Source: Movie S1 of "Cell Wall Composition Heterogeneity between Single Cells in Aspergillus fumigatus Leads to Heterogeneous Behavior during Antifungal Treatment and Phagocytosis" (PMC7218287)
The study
The authors measure how much genetically identical conidia (asexual spores) differ in cell wall labelling, using flow cytometry and microscopy, and test whether such differences matter for antifungal treatment and for uptake by macrophages.

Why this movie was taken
It is part of the time-lapse confocal series following single conidia placed in liquid minimal medium with caspofungin (0.5 µg/ml), a drug that targets cell wall synthesis. The strain, MFIGRag29, expresses the red fluorescent protein Katushka in the cytosol; an intact compartment keeps this signal and a lysed one loses it. Calcofluor White (25 nM), which labels wall chitin, was also in the medium. The clip is one small greyscale panel with two cells, most likely the Katushka channel, though no label confirms this. In the series, Z-stacks were taken about every 30 min at 37°C, beginning after about 1 h in the medium. No clock or scale bar is visible in the frames supplied.

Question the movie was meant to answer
How do individual conidia behave over time in caspofungin; do they grow, and do their compartments stay intact?

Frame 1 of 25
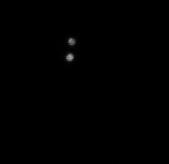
Two *Aspergillus fumigatus* conidia are still at the spore stage, each a compact, rounded compartment with no germ tube, and both appear intact after what should be roughly an hour in caspofungin. Their signal fills the cell body rather than tracing a rim, which fits cytosolic Katushka better than Calcofluor-labelled wall chitin. The cell nearer the open part of the field is somewhat brighter, perhaps because it holds more reporter or lies closer to focus; one frame cannot separate these.

A dormant conidium is known to carry a wall of β-1,3-glucan, chitin and galactomannan beneath melanin and a hydrophobin coat. Given water and nutrients, it resumes metabolism, takes up water and swells evenly, then directs secretion and wall synthesis to one site and sends out a germ tube. Turgor pushes outward throughout, so new wall must keep pace with expansion.

Caspofungin blocks β-1,3-glucan synthase, so its effect should show mainly once wall is being built; in other work, growing *A. fumigatus* tips often burst while other compartments survive. The experiment asks whether each genetically identical spore swells, germinates and keeps its cytosol, or lyses and loses Katushka. Without a scale bar or earlier frame, I cannot tell whether swelling has begun.

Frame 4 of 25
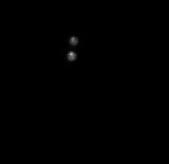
Both conidia are probably in early isotropic swelling, taking up water and loosening the spore wall without yet choosing a growth site. Each compartment is slightly wider than at the start, by roughly a tenth, stays rounded and bears no germ tube. If each frame is one stack, this took about an hour and a half, a plausible pace for swelling, though softer focus could exaggerate so small a gain.

Katushka dims by about a fifth in both cell bodies, to the same degree. Total signal per spore hardly changes, so dilution of a fixed amount of reporter into a larger volume is the simplest account, with bleaching or focus as alternatives; retained signal throughout both cells argues against lysis.

Within the brighter conidium, signal becomes concentrated in a spot that shifts position between frames; its neighbour keeps a fainter patch. This may be reporter gathered in a compartment or cytoplasm displaced by vacuoles, and the shift could simply be the spore rotating. It is not evidence of a polarity site. Caspofungin has not visibly prevented this early enlargement.

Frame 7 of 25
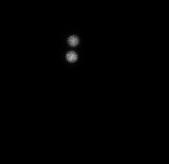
Both conidia are in clear isotropic swelling, and their metabolism has probably restarted. Each compartment widens by about a third over three frames, growing at every step, yet stays round with no germ tube. If they are near-spherical, volume has more than doubled, though brighter edges may inflate that.

Katushka signal rises across both cell bodies as they enlarge. Water uptake alone would dilute the reporter, so new synthesis probably outpaces dilution, although fluorophore maturation or a better focal plane could contribute. Both membranes evidently still hold the cytosol.

The bright patch fades first in the dimmer conidium, then in its neighbour, leaving a more even, mottled cytosol. Small darker areas could be vacuoles or nuclei excluding reporter, but noise is also possible. The wall is yielding to turgor without rupture despite caspofungin; presumably loosened spore wall, residual glucan synthesis or chitin supports this even expansion.

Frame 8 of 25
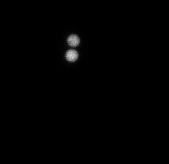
Both conidia are still swelling isotropically and probably adding cytosolic protein as they go. Each compartment widens by about a seventh in this single step, among the largest gains so far, stays round and shows no germ tube, so no growth site has visibly been chosen. Some of that gain may come from brighter edges.

Katushka brightens in both cell bodies, most in the conidium that was already the brighter one. The rise despite enlargement again favours synthesis or maturation of the reporter over dilution, though a focus shift could contribute. It also means neither membrane has leaked its cytosol.

The gap between the spores narrows mostly because both expand; their centres also lie slightly closer, but by no more than they have wandered between earlier frames. In other work, swelling conidia shed their hydrophobin coat and become adhesive, but simple drift explains this equally well. The cytosol remains mottled, too coarsely resolved to identify vacuoles or nuclei. Caspofungin has still not stopped expansion; polarised growth, which depends more on local glucan synthesis, remains untested here.

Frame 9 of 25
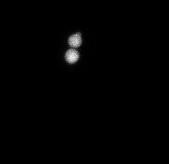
The dimmer conidium has probably broken symmetry and begun a germ tube. Its Katushka-filled outline now carries a small, blunt bulge on the side facing away from its neighbour, where one frame ago the contour was smooth. In germinating *Aspergillus*, Cdc42-type polarity signalling, actin and secretory vesicles focus membrane and wall delivery on one such site while turgor pushes it outward. The bulge is fainter than the body, as expected for a narrower, thinner volume of cytosol. A bleb through weakened wall could look similar, but the body keeps its signal, so gross leakage is unlikely; sustained elongation would settle it.

The brighter conidium remains round and widens by about a tenth, so the two spores now differ in stage despite sharing genotype and drug. The budding cell's body also enlarges slightly. Caspofungin has therefore not blocked the apparent start of polarised growth, though tip wall synthesis is where its effect should now tell.

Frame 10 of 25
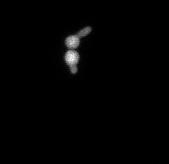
Both conidia have now switched from isotropic swelling to polarised growth. The dimmer cell's bulge extends in one interval into a blunt, fairly even-width germ tube about one and a quarter spore widths long, so a bleb now looks unlikely. The brighter conidium, smooth a frame ago, sends out its own tube, roughly half as long, so it lags its neighbour by about one interval, perhaps half an hour.

Body widening slows to about a twentieth in both cells as the tubes emerge, which fits vesicle traffic and wall loosening being redirected to one site. Katushka runs continuously from body into tube, showing that cytosol fills it; the tube's weaker signal fits a thinner volume. Neither tip has lost signal, so its wall is holding turgor despite caspofungin, probably through residual glucan and chitin.

The tubes point away from each other, but with two cells this could be chance.

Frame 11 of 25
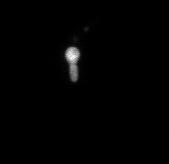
The conidium that germinated first has most likely lysed: body and tube lose nearly all Katushka within one interval, leaving only a faint remnant near its former tip and a trace near the tube base. Caspofungin probably left too little β-1,3-glucan in the new wall, so turgor tore it and the cytosol escaped; the breach itself is not visible. The simultaneous loss fits a germling with no septum yet, where one hole empties the whole cell. Bleaching would not spare the neighbour, and remnants near the old position make detachment less likely. My inference that this tip wall was holding turgor thus held only briefly.

The surviving conidium keeps its signal and roughly doubles its tube length, with an even width and rounded tip. It shifts slightly toward the emptied cell, perhaps because that cell collapsed, or by drift. Having germinated later, it may simply have been exposed to tip-wall stress for less time, so its survival does not yet show greater tolerance.

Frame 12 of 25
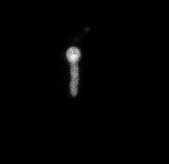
The surviving conidium is extending its germ tube faster and has outlasted its neighbour in caspofungin. The tube lengthens by about one spore width, compared with roughly three-quarters in the previous interval, while the spore body barely changes size. Growth is therefore confined to the tube, presumably with vesicles delivering membrane and wall enzymes to the apex. The tip stays rounded and Katushka still runs from body to tip, so wall assembly is keeping pace with turgor, perhaps through residual glucan synthesis or extra chitin.

The first cell emptied within two frames of its tube appearing, when last seen at about one and a quarter spore widths long. This one is intact after the same time at about twice that length, which weakens my suggestion that shorter exposure explains its survival. One pair cannot reveal why they differ.

A slight bend partway along suggests that the growth axis shifted, although drift during scanning could mimic it. The emptied cell's remnant persists faintly without recovery, supporting lysis.

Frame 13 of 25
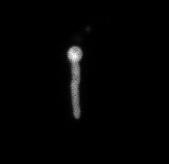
The surviving germling is speeding up its tip growth in caspofungin and still holds its cytosol. The tube gains about one and a half spore widths, against roughly one in the previous interval, while the spore body hardly widens. The bend keeps about the same distance from the spore and the new length lies beyond it. This is direct support for apical extension, with older tube wall fixed in place, and it makes a real change of growth axis likelier than scan drift.

If the tube is roughly cylindrical, the compartment has gained about a third in volume, yet Katushka does not visibly dim, so reporter synthesis is probably keeping up with dilution. The newest stretch is slightly narrower, though still smooth and rounded at the tip, with no swelling that would suggest a yielding wall. Residual glucan synthesis or compensatory chitin may sustain it; this signal cannot distinguish them. Katushka runs unbroken from spore to tip, so no septum is evident, and a single breach could still empty the whole cell.

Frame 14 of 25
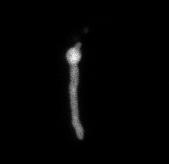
The surviving germling has probably established a second growth site while its first tube keeps elongating. A short projection, about half a spore width long and clearly narrower than the main tube, now leaves the spore body on nearly the opposite side, where the outline was smooth one frame ago. Bipolar germination of this kind is known in *Aspergillus*, usually after the first tube is established. A bleb through drug-weakened wall is an alternative, but the body and tube keep their Katushka; further elongation would decide. It heads toward the emptied neighbour's position, which could be chance.

The first tube gains about one and a half spore widths, much as in the previous interval, and now spans about five and a half. Its acceleration has levelled off, perhaps because secretion is now shared between two sites. A new bend lies close to the previous tip, so the apex turned as it advanced while older wall stayed fixed. That tip remains rounded and unswollen. The second site gives caspofungin another stretch of young wall to challenge.

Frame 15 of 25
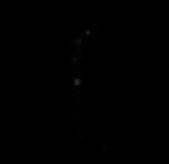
The surviving germling has most likely lysed too: within one interval its spore body, long tube and new projection lose nearly all Katushka. The first cell's remnant is still visible, even slightly brighter, so focus loss or failed illumination is unlikely. Turgor probably tore wall left short of β-1,3-glucan by caspofungin, releasing the cytosol. Loss along the whole length supports the earlier inference that no sealing septum divided the cell.

The breach itself is not resolved, and the main apex and the short second projection are both candidates, being young wall. A very faint patch newly appears beyond the main tip, nearly two spore widths ahead of it; it may be cytosol expelled there, which would favour the apex. In other work, lysed tips under caspofungin sometimes keep an extracellular fluorescent deposit at the apex (PMC12884456). The projection appeared just one frame earlier, so it may have been a bleb rather than a germ tube.

A compact spot persists partway along the former tube, with a fainter trace in the spore, perhaps reporter trapped in organelles or collapsed cytoplasm. This germling lasted about four frames longer than its neighbour and its tube grew to about five and a half spore widths, so the pair differed in timing and extent of growth, but apparently not in outcome.

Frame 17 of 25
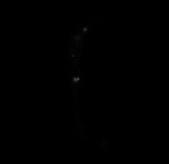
Both germlings remain lysed two frames on: Katushka does not refill either spore body or the long tube, and no new outgrowth appears. With turgor and cytosol lost, neither cell could drive tip growth, and nothing here suggests that an intact compartment is rebuilding either one.

What changes is the residue. The compact spot in the second germling's former tube first flattens and brightens, then resolves into two adjoining lobes. Collapsed cytoplasm is probably condensing and breaking up inside the wall ghost, concentrating trapped reporter rather than making more, though rotation or a focus change could also alter its shape. A small resealed pocket of living cytoplasm is possible, but sustained growth would be needed to support that.

The remnants of both cells shift in broadly the same direction in the last interval, which fits drift of the field or of the ghosts rather than active movement. Their persistence continues to argue against bleaching as the cause of the earlier signal loss.

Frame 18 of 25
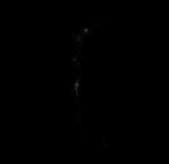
The residue in the second germling's tube has changed form, and a resealed pocket of living cytoplasm has to be considered, though it is the less likely reading. The two lobes give way to one rounded body with a narrow, fainter tail running along the former tube toward its old tip. In other work, *A. fumigatus* recovers from caspofungin-induced lysis by intrahyphal growth, in which an intact compartment sends a new hypha across its septum into the emptied one (PMC12884456). A tapering outgrowth inside the old tube would resemble that, but no septum or intact compartment was evident here, and the same work reports that lysed germlings lacking septa do not regrow.

Collapsed cytoplasm stretching along the wall ghost would look similar, and the remnant's dimmer Katushka gives no sign of renewed reporter synthesis, although spreading or defocus could dim it. This germling's remnants also shift away from the first cell's, which hardly move, so field drift alone no longer suffices; the ghost may have moved or its contents slid. The first cell shows no recovery. Continued elongation with rising Katushka would favour regrowth.

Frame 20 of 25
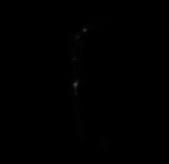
The second germling most likely remains lysed, and the idea of regrowth inside its emptied tube is now weaker. The tail that might have been an intrahyphal hypha does not lengthen over two frames, roughly an hour if each is one stack. Before lysis, this cell's tip advanced by about three-quarters to one and two-thirds of a spore width per interval, so a new hypha growing at anything like that pace should have shown.

The rounded body becomes brighter and more compact while the tail fades, leaving a slight thickening at its far end. Residual cytoplasm is probably drawing together and concentrating the Katushka it already holds; new synthesis in a small resealed pocket remains possible, because the brighter signal alone cannot separate the two. A faint stub also appears on the spore-facing side, perhaps another strand of residue, but it is too weak to call outgrowth.

The trace in the spore stays faint, and the first cell's remnants persist without refilling, so neither germling shows convincing recovery in caspofungin.

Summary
Each conidium takes up water, swells under turgor, then directs wall building to one site as a germ tube. Times assume one stack per frame, starting at about 1 h. Both spores swelled evenly from about 1 to 4.5 h (frames 1-8), slowly at first, widening about 1.7-fold. Katushka dimmed by about a fifth early, as dilution would predict, then brightened despite the expansion, so reporter synthesis had probably resumed. One conidium germinated at about 5 h (frame 9), its neighbour at 5.5 h (frame 10). The first lost nearly all Katushka by 6 h (frame 11). The second extended its tube to about five and a half spore widths and formed a short opposite projection at 7.5 h (frame 14), then emptied by 8 h (frame 15). Caspofungin probably left young wall too short of β-1,3-glucan to hold turgor. No breach was resolved, though a very faint patch beyond the second tip hints at apical release. Only compact residues remained, changing shape without regrowth to the end (frame 25, about 13 h).

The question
For these two conidia the answer is clear: both swell (frames 1-8) and germinate (frames 9-10) in caspofungin, so the drug did not prevent early growth. Neither compartment stays intact. One lyses between frames 10 and 11, the other between frames 14 and 15, after markedly more growth. Persistent signal elsewhere argues against bleaching or failed illumination. In the study's untreated movie (Movie S4), two conidia dim early, swell and germinate at frames 8-9, also one frame apart, and keep their cytosol through its 12 frames, one tube reaching about the length at which the second germling here lysed. Germination was therefore not clearly delayed, the stagger between spores need not be a drug effect, and lysis is plausibly caused by caspofungin, though the control stops before frame 15. The fate is not universal: in the two other treated movies (S2, S3), a germ tube empties while the spore keeps its Katushka and sends out new tubes, one germling later dying and the other surviving to the end. So few cells, with no visible wall label, cannot show how common each fate is or whether wall differences explain it.

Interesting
First, the longer-lived germling came from the brighter spore. Reporter level might track metabolic state or wall-repair capacity, but with one pair this is speculative and focus could contribute. Measuring initial Katushka and Calcofluor against survival time in hundreds of conidia, with and without drug, would test it.

Second, both germlings here emptied whole, whereas the germlings in S2 and S3 lost only the tube. A sealed septum at the tube base could explain the difference; in other work, lysed germlings without septa do not regrow (PMC12884456). The short projection one frame before the second lysis could be a second germ tube or a bleb. Imaging every minute with septum, polarity and chitin markers, and adding osmotic support such as sorbitol, could separate these.

Third, a compact Katushka body persisted in the emptied tube and bore a tail that faded without lengthening. It is probably collapsed cytoplasm, since it neither grew nor refilled over ten frames; a resealed, living pocket is less likely. Membrane-potential dyes, photobleaching recovery and drug washout would show whether it is enclosed, alive and able to regrow.

